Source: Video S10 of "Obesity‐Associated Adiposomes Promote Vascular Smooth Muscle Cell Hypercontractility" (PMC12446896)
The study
The authors isolate adiposomes, extracellular vesicles released by fat tissue, from lean and obese people and from mice on a standard diet or with diet-induced obesity (DIO), and test what they do to small arteries and to vascular smooth muscle cells (SMCs).

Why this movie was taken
It is one of a set recording calcium in cultured SMCs (human aortic SMCs according to the methods) exposed to mouse adiposomes under different conditions. Here the adiposomes come from DIO mice and the bath contains no calcium (0 mM Ca2+). Cells are loaded with Fluo-4 AM, a dye that is brighter when intracellular calcium rises. Left: grayscale fluorescence. Right: the same field in pseudocolour; no colour key is shown. Confocal, 40x water-immersion objective, 2 frames per second; the printed clock runs from 00:01 to 02:26 (read as min:s). The related figure legend gives a 30 s baseline, then 120 s with adiposomes; the moment of addition is not marked in the frames shown. No scale bar in the frames.

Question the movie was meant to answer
Does the calcium signal in the cell change over the recording when DIO adiposomes are given without calcium in the bath, and if so, when and where?

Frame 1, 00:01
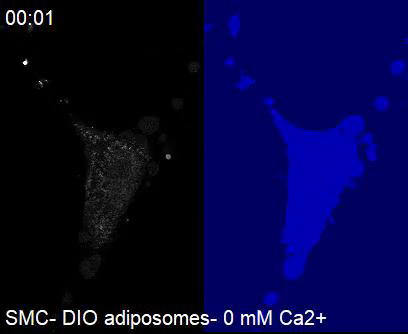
A single vascular smooth muscle cell sits at what looks like resting calcium: Fluo-4 is dim through the cell body, with no raw hot spot or wave. The normalised image is uniform at this instant because each point is shown relative to its own starting value, so it does not by itself show that resting calcium is even. In smooth muscle generally, pumps hold cytosolic calcium near 100 nM by pushing it out of the cell and into the sarcoplasmic reticulum. Calcium rises when plasma-membrane channels admit it or when IP3 or ryanodine receptors release the store, and calmodulin then activates myosin light-chain kinase to drive contraction.

With no calcium in the bath, influx should be largely removed, so a rise after DIO adiposomes would point to internal stores, while no rise would fit a need for entry, though depleted stores or an unresponsive cell could also explain it. By the legend's timing, this frame falls in the baseline, before adiposomes.

The cell is broad and tapers into processes, one continued by a row of bright specks. Faint rounded bodies around its edge and beyond its tips also carry dye, so they are probably blebs or beaded, retracting processes, perhaps reflecting stress or weakened adhesion without calcium. The fine bright grains in the cytoplasm could be dye trapped in organelles; single-wavelength Fluo-4 cannot separate that from locally higher calcium.

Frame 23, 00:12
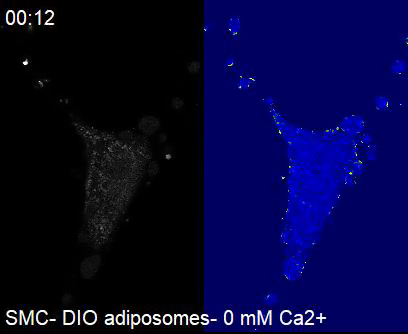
The smooth muscle cell is still holding its resting calcium during the baseline: over these eleven seconds mean Fluo-4 in the cell body falls only about 5%, the rounded bodies around it stay dim, and no wave or sustained hot spot forms inside the cell. Extrusion and store uptake are therefore probably balancing whatever leaks into the cytosol, and removing bath calcium is not setting off visible store release.

The normalised signal now shows high specks, mostly along the cell margin and around the detached bodies, but most change position from frame to frame and have no matching rise in the raw fluorescence. Ratio noise where dye signal is faint explains them better than calcium sparks or entry beneath the membrane, though very brief local events cannot be excluded. One speck has just appeared beyond the flank opposite the cluster of rounded bodies, at about 00:12, where a very small, faint fragment may be coming into view.

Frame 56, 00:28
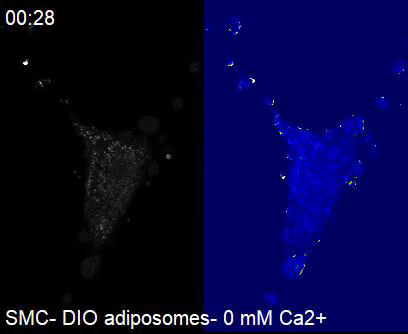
The smooth muscle cell reaches the end of the stated baseline without a calcium rise: Fluo-4 stays dim through the cell body, and no wave spreads from the margin or interior. Its sarcoplasmic reticulum is therefore not visibly releasing calcium before adiposomes are due.

The reference is not fully steady, however. Raw dye has sunk by about 12% since the start, and unevenly: some 16% in the narrow half and in the flank beside the rounded bodies, but only about 4% in the opposite flank. Slow calcium loss into a calcium-free bath, bleaching, or a small focus or shape change could contribute; bleaching alone should not spare one flank so well.

Two small bodies just outside that better-preserved flank emerge from near darkness during this interval, which is why a high normalised speck has held its place there. They probably are dye-containing fragments moving or coming into focus; a local calcium rise inside them is possible, but it does not spread to the cell.

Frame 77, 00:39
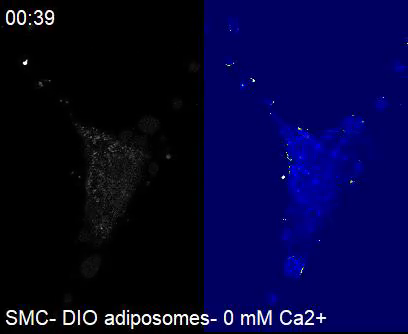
The smooth muscle cell makes no visible calcium response in roughly the first nine seconds after adiposomes are due: Fluo-4 stays dim and no wave or flash crosses the cell body. IP3-linked agonists can release smooth muscle stores without outside calcium; in airway smooth muscle, the histamine peak is unaffected by removing it (PMC5893132). There is no sign of such a trigger yet, although delivery may be incomplete and vesicle fusion or uptake generally takes longer.

The raw dye instead falls faster, by about 12% in ten seconds where the whole baseline lost as much in nearly thirty. The narrow half and the flank beside the rounded bodies lose about 16%, the opposite flank only 4%. A sudden, regional step at the expected time of solution addition fits a disturbed focus or cell shape better than bleaching; regional calcium loss could contribute.

In the narrow half, a rounded, grain-poor area becomes discernible along the better-preserved side, probably a bleb or vacuole entering the plane. High-ratio specks keep recurring along the preserved flank without inward spread. They probably mark a margin edging into initially dim areas, though weak local calcium release there cannot be excluded.

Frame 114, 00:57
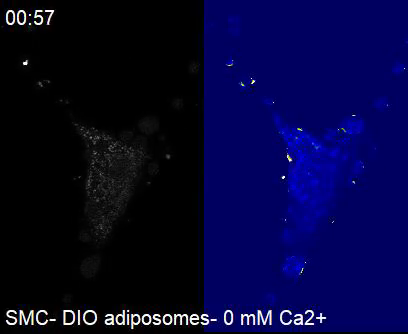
The smooth muscle cell still shows no cell-wide calcium response by about 27 s after adiposomes are due: Fluo-4 stays dim and no wave crosses the body. After the fast fall around the expected addition, mean dye signal is now almost level, with the narrow end still lowest and no rebound. If vesicles have arrived, they have not triggered the fast, regenerative store release that IP3-linked agonists typically cause in smooth muscle. A slower route through vesicle uptake remains possible.

The high-ratio patch on the preserved flank lies where it already showed intermittently from about 00:17, and from about 00:42 it is continuous and larger. Calcium sparks usually last tens of milliseconds, so this is not a single spark. Raw dye there is somewhat above its start but less than half as bright as the cytoplasm and is not climbing, so a cell edge or faint bleb has probably moved slightly into a dim area, though sustained local calcium cannot be excluded.

Inside the broad end, one small grain has brightened gradually; its normalised spot flickers near 00:45, 00:48 and 00:57. The cytoplasm around it does not brighten, so a shifting dye-filled organelle is likelier than local release, but both fit.

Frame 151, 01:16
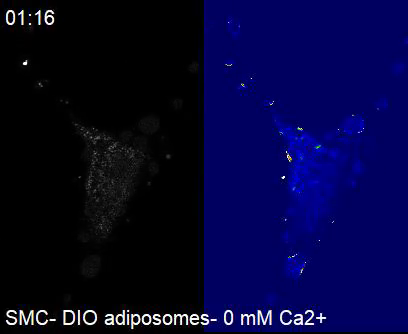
The smooth muscle cell still has no cell-wide calcium rise about 46 s after adiposomes are due: Fluo-4 stays dim and no wave leaves any part of it. This is an informative silence. In the companion recording with 2 mM calcium, DIO adiposomes start raising Fluo-4 at about 01:02 and bring it to roughly 2.5 times its earlier level by 01:16, and a cell pretreated with thapsigargin, which empties the stores, also begins to respond at about that time. A need for calcium entry fits, though each condition is a single cell and delivery here is unproven.

The narrow half has dimmed a little further, while the preserved flank holds. Loss of calcium or a tilt in focus could both explain this growing difference.

At the flank patch, a faint rounded body now emerges beyond the cell edge from about 00:58, and local dye rises by about half by 01:13 while staying dimmer than the cytoplasm. A bleb filling or coming into focus is likelier than calcium release. The small grain in the broad end brightens slowly and without spreading, as a dye-filled organelle moving into view would; slow, confined calcium accumulation remains possible.

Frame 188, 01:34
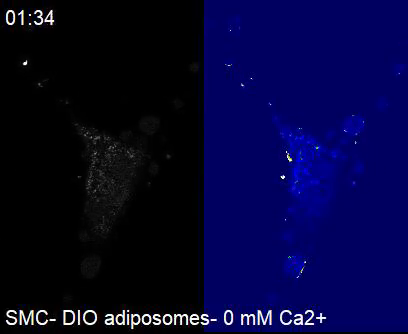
The smooth muscle cell still mounts no cell-wide calcium rise about 64 s after adiposomes are due: Fluo-4 stays dim and no wave starts from the flank, the broad end or the narrow tip. Influx is still largely ruled out by the calcium-free bath, so the stores are not visibly discharging in its place. That fits a need for calcium entry, although empty stores or failed delivery would look the same without a later test agonist.

The normalised signal continues to separate: the narrow half loses about another 15% of its dye signal, while the preserved flank hardly changes and looks more grainy. In the narrow half, grains now largely give way to the smooth rounded area, so the plane is probably crossing a bleb or vacuole there. From about 01:25 small specks come and go inside the preserved flank without joining or spreading, so drifting dye-filled organelles are likelier than coordinated release.

The broad-end grain has passed its peak: its raw dye fades slowly from about 01:17, while its normalised spot flickers around the display threshold. A single slow rise and fall suits an organelle passing through focus better than repeated store release.

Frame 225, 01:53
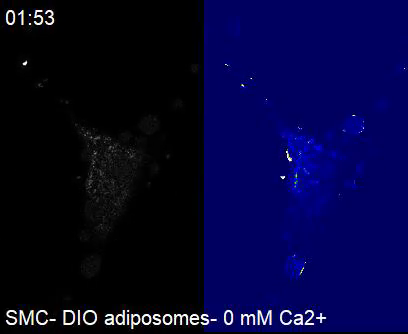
The smooth muscle cell still gives no cell-wide calcium response about 83 s after adiposomes are due: raw Fluo-4 stays dim, no wave forms, and the narrow half keeps dimming. Its stores are not visibly discharging. Because vesicle uptake in other cells often takes minutes or longer, this tests early signalling better than effects of internalised cargo.

The specks inside the preserved flank recur along one short line parallel to the margin. They flicker in the normalised signal, almost vanishing near 01:47 and returning by 01:50, but the raw dye at the line's strongest grain climbs gradually, to about three quarters above its starting value. The surrounding cytoplasm does not brighten. Organelles shifting along the cytoskeleton or into focus could do this; weak release from sarcoplasmic reticulum beneath the membrane is also possible, but nothing spreads.

The rounded body on the flank gains a little more dye at about 01:45. High-ratio edges of the cell and the narrow-tip body lie on opposite sides, and the field as a whole has not shifted, so stage drift cannot explain them. Local shape change is likelier: the narrow-tip body has become rounder than at the start with no gain in area.

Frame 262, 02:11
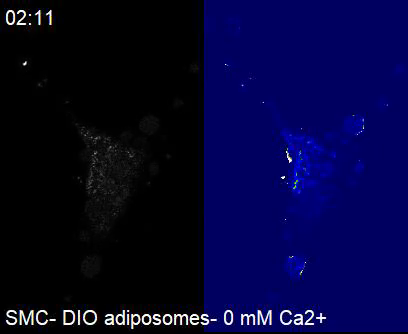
The smooth muscle cell still gives no cell-wide calcium rise about 101 s after adiposomes are due: raw Fluo-4 stays dim, no wave forms, and the narrow half shows no recovery. If the vesicles arrived and the stores are filled, early signalling is not discharging them in bulk.

The short line inside the preserved flank now stays visible throughout, with its lower end strongest and its individual specks still varying. Raw dye does rise at these grains, one now being about twice its starting brightness, but the cytoplasm between them does not. Such persistent, point-like gain fits dye-filled organelles or a cell fold settling into a new position better than brief sparks, though sustained local calcium near the membrane remains possible.

A smooth, round, grain-poor disc is now outlined in the broad end. It is probably the nucleus, seen better as the focal plane or the cell shifts. The narrow-tip body's cell-facing edge, high on and off since about 01:15, recurs; the body has probably changed shape slightly rather than admitted calcium, because its interior does not brighten.

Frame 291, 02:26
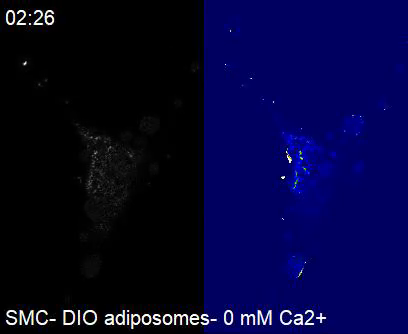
The smooth muscle cell ends the recording about 116 s after adiposomes are due without a cell-wide calcium rise: raw Fluo-4 averages about half its starting value, no wave forms, and the narrow half is lowest, at under 40%. With entry largely removed, DIO adiposomes therefore trigger no visible bulk store release in this cell. In companion cells with 2 mM calcium the same kind of vesicles raised Fluo-4 well before this, so a need for external calcium fits; a final store-release test would still be needed to exclude failed delivery or emptied stores.

The local high-ratio sites do increase late. The line inside the preserved flank extends toward the broad end, and a few specks hold position deeper inside. Raw dye rises at these grains, but more of that flank's fine structure has dimmed than brightened since the start, as expected if dye-filled organelles moved or the focus changed. Weak, confined store release remains possible.

The spot that peaks in the broad end near 02:21 is a different grain from the earlier one, which has returned to its starting brightness. The narrow-tip body's cell-facing edge flickers out, but the body itself stays rounder than at the start.

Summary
Vascular smooth muscle cells keep cytosolic calcium low by pumping it outward and into the sarcoplasmic reticulum; entry through membrane channels or release through IP3 or ryanodine receptors raises it and drives contraction. Here the calcium-free bath largely removes entry, leaving stores as the main possible source.

The single cell stays dim in Fluo-4 through the stated baseline (00:01 to about 00:30), then shows no cell-wide rise or wave in the roughly 116 s after adiposomes are due. Its signal instead sinks to about half: some 12% by 00:28, fastest from about 00:28 to 00:38, and more slowly after. The narrow half falls below 40%, while the flank away from the rounded bodies keeps about 86%. Bleaching alone cannot explain that contrast; a focus or shape change probably dominates, with dye or calcium loss possible.

Small high-ratio sites are the exception. A patch at the preserved flank, intermittent from about 00:17 and continuous from 00:42, becomes the edge of a faint rounded body from about 00:58. A grain in the broad end brightens until about 01:17 and fades, and a line of grains inside the flank strengthens from 01:37 to the end. Raw dye does rise at these points, but not in the cytoplasm around them, so moving dye-filled structures are likelier than calcium release, which remains possible.

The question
The movie answers mostly. Cell-wide calcium shows no visible increase at any time. The same measurement finds a clear one in companion movies: with 2 mM calcium, DIO adiposomes raise Fluo-4 to about 2.5 times its earlier level from about 01:02, and a thapsigargin-pretreated cell starts to respond at about the same time. A cell given obese human adiposomes without calcium also only declines, by about 17% in 104 s.

Together these fit a response that needs external calcium and not filled stores. They do not prove it, because each is one cell, addition is unmarked, and neither vesicle delivery nor store content is shown here. The DIO responses start about 32 s after the stated baseline, whereas an obese-adiposome response with calcium starts near 00:30, so either DIO vesicles act later or they were added later; the true exposure here may be shorter than 116 s. A vehicle recording and a final store-release test are needed. Effects slower than two minutes are untested.

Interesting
1. The fine grains fade from the narrow half and the flank beside the rounded bodies, but the cell outline narrows only slightly, so retraction is weakly supported. A tilting focal plane, or a cell lifting as calcium-dependent adhesion weakens, is likelier. Confidence is low to moderate. Test with a membrane marker, z-stacks and vehicle.

2. Smooth rounded structures come into view: one in the narrow half, discernible by about 00:39 and clear by 01:34, one beyond the preserved flank from about 00:58, and a disc in the broad end that is probably the nucleus. The first two could be blebs, like the bodies outside, or a vacuole. In blebbing carcinoma cells, expanding blebs raise calcium through STIM-Orai1 (PMC7817837); here entry is removed and the bodies stay dim. Test with membrane, nuclear and endosome dyes and a viability marker.

3. The late specks align inside one flank, suggesting organelles along the cytoskeleton or confined release from reticulum. I favour organelles, because more points in that flank dimmed than brightened. Test with a ratiometric calcium sensor, organelle markers, faster imaging and ryanodine or IP3 receptor blockers.

